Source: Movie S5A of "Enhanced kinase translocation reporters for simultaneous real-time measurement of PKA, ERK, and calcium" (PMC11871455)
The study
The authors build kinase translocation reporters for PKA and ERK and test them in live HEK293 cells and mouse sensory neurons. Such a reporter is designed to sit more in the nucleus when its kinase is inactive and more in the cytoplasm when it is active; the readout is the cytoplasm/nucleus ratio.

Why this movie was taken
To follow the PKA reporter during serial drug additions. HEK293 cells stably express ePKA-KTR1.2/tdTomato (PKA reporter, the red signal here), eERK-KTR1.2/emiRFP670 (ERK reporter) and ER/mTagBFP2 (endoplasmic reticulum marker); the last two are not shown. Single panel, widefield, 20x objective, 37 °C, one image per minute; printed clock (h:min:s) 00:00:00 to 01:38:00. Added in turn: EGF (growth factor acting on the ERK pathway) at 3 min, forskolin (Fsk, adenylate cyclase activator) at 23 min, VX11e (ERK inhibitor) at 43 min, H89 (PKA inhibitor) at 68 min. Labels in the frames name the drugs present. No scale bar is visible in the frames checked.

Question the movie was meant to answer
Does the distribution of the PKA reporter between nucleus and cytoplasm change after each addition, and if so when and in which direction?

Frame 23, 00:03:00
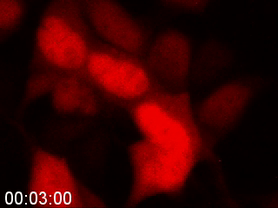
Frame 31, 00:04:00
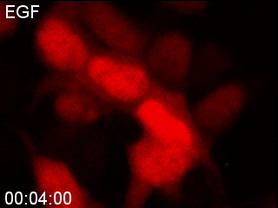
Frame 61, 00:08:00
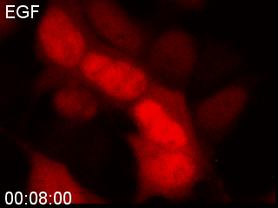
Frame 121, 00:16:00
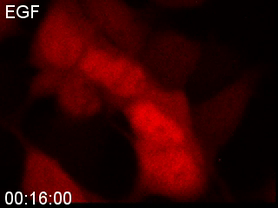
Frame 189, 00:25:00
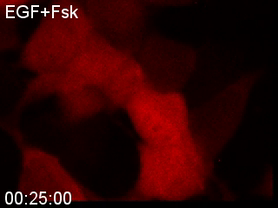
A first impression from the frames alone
The PKA reporter leaves nuclei late and partially under EGF, before any cAMP-raising drug. Seen: the nuclei stay dominant at 8 min, then lose contrast from about 10 min and keep drifting until forskolin. Cytoplasm brightens at the edge of the first upper-left cell, so bleaching alone does not explain it. Established knowledge: EGF activates ERK and RSK, and RSK and PKA both prefer basic sites. Inference: the slow start is compatible with RSK or another downstream kinase acting on the sensor, ERK altering nuclear transport, or modest EGF-driven cAMP. Cell flattening and a response to the addition or to imaging light are non-signalling alternatives, because the baseline is only three minutes and there is no vehicle control. This bears on the selectivity of a reporter intended for multiplexing.

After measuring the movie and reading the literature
PKA reporter slowly leaves nuclei after EGF alone
After EGF alone, the PKA sensor slowly and only partly leaves the nucleus in five of seven measured cells, a few minutes behind the ERK sensor; the paper already plots and states this and calls it EGF-induced PKA activation.

What cannot be tested comes first: no movie or passage I read blocks PKA or RSK before EGF, mutates the phosphosites, or supplies an inert volume marker. The cause of the shift is therefore inferred, and only the shift itself is seen.

The shift is real. After dividing each nucleus by whole-field signal, five of seven nuclei fall to 0.70-0.78 of baseline by 20-22 min, with median onsets at clock 8-13 min although EGF arrived at 3 min. I repeated this with forty displaced ROIs per nucleus; the fall holds for most placements, but onset can move by several minutes. Two nuclei show no fall: a small, poorly resolved one, and the elongated one, which sits at the display ceiling early on. Its C/N still rises modestly, 0.41 to 0.52. Forskolin then moves the reporter faster and further.

Cytoplasmic evidence is weaker. The upper-left cell brightens as the first reader said, but its edge first dims sharply on addition and then recovers, without measurable image shift. Patches in the right-hand cell disagree. Shape change therefore inflates some ratios, though it does not easily explain a nuclear loss starting minutes later.

In S5B the ERK reporter has left four of five nuclei by 6-7 min and the fifth by 9, so the PKA reporter generally lags. Leakage between channels is negligible in two of two test cells. In the forskolin-first movies the same measure detects export in four of four nuclei. No opened movie can repeat the EGF-first PKA result.

It is not new. The abstract says ERK activation induces PKA activity; the text describes a 'slight and slow' shift and reports it again for this very movie. Fig 5D plots it and Fig 5E gives a near-flat buffer control, which the first reader thought was missing.

The kinase stays open. The nearest other paper, PMC5247693, finds EGF-driven PKA activity in HeLa by FRET, unaffected by U0126. The source says VX11e reverses its shift, yet by eye in Fig 4C that curve ends about where EGF alone does. RSK acting on the sensor remains possible, at about one in four.

Verdict: real in this one field, EGF-dependent according to the paper's controls, and already reported. What remains is a narrow question of reporter selectivity.

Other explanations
1. RSK or another basophilic kinase acting on the sensor, 0.24. For: lag behind ERK and the claimed VX11e sensitivity (inference). Against: no direct evidence; in HeLa an EGF response of PKA FRET sensors survives U0126, which does not favour an ERK/RSK-only route there. Untested here.
2. Cell spreading, edge movement or focus, 0.08 as main cause. For: the upper-left cytoplasm patches collapse and recover after addition; right-hand patches disagree; no volume marker. Against: onset of nuclear loss is minutes after the abrupt change at 4 min, in 5 of 7 nuclei; C/N also rises. It probably inflates some ratios.
3. ERK-driven change in nuclear transport, 0.06. Neither shown nor excluded.
4. Vehicle, light, bleaching or drift, 0.03. Against: buffer and ATP plots near flat; loss survives division by field signal; registration shift under 0.5 px.
5. Bleed-through of the ERK reporter into red, 0.01. Two of two cells with ERK-reporter readings of about 202-246 read only 18-20 in red, against 3-5 in empty areas, at 0 and 6 min.

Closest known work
PMC11871455 (source, opened): same movie and same effect, quantified, with a buffer control.
PMC5247693 (opened): nearest other paper. HeLa cells with PKA and ERK FRET-FLIM sensors; EGF activates both, in nearly the same drug order (EGF, forskolin/IBMX, U0126, H89). Differs: cell type, sensor class, response concomitant with ERK and unaffected by U0126.
PMC11475874 (preprint of the source, opened for search terms only): abstract mentions crosstalk.
Left as new: nothing in the observation. Only the minutes-long lag per cell and the weak Fig 4C reversal are added reading, and the lag is already visible in Fig 5D.

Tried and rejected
My earlier reading that the left-cell cytoplasm ROI was lost to a stage shift: withdrawn, because registration finds under 0.5 px shift. Timing the elongated nucleus, or calling it a non-responder: rejected, display ceiling. Treating the right-hand cell's doubled C/N as a clean measure: rejected, its cytoplasm patches disagree. Bleed-through: tested, negligible. Searches returned no closer open paper than PMC5247693.

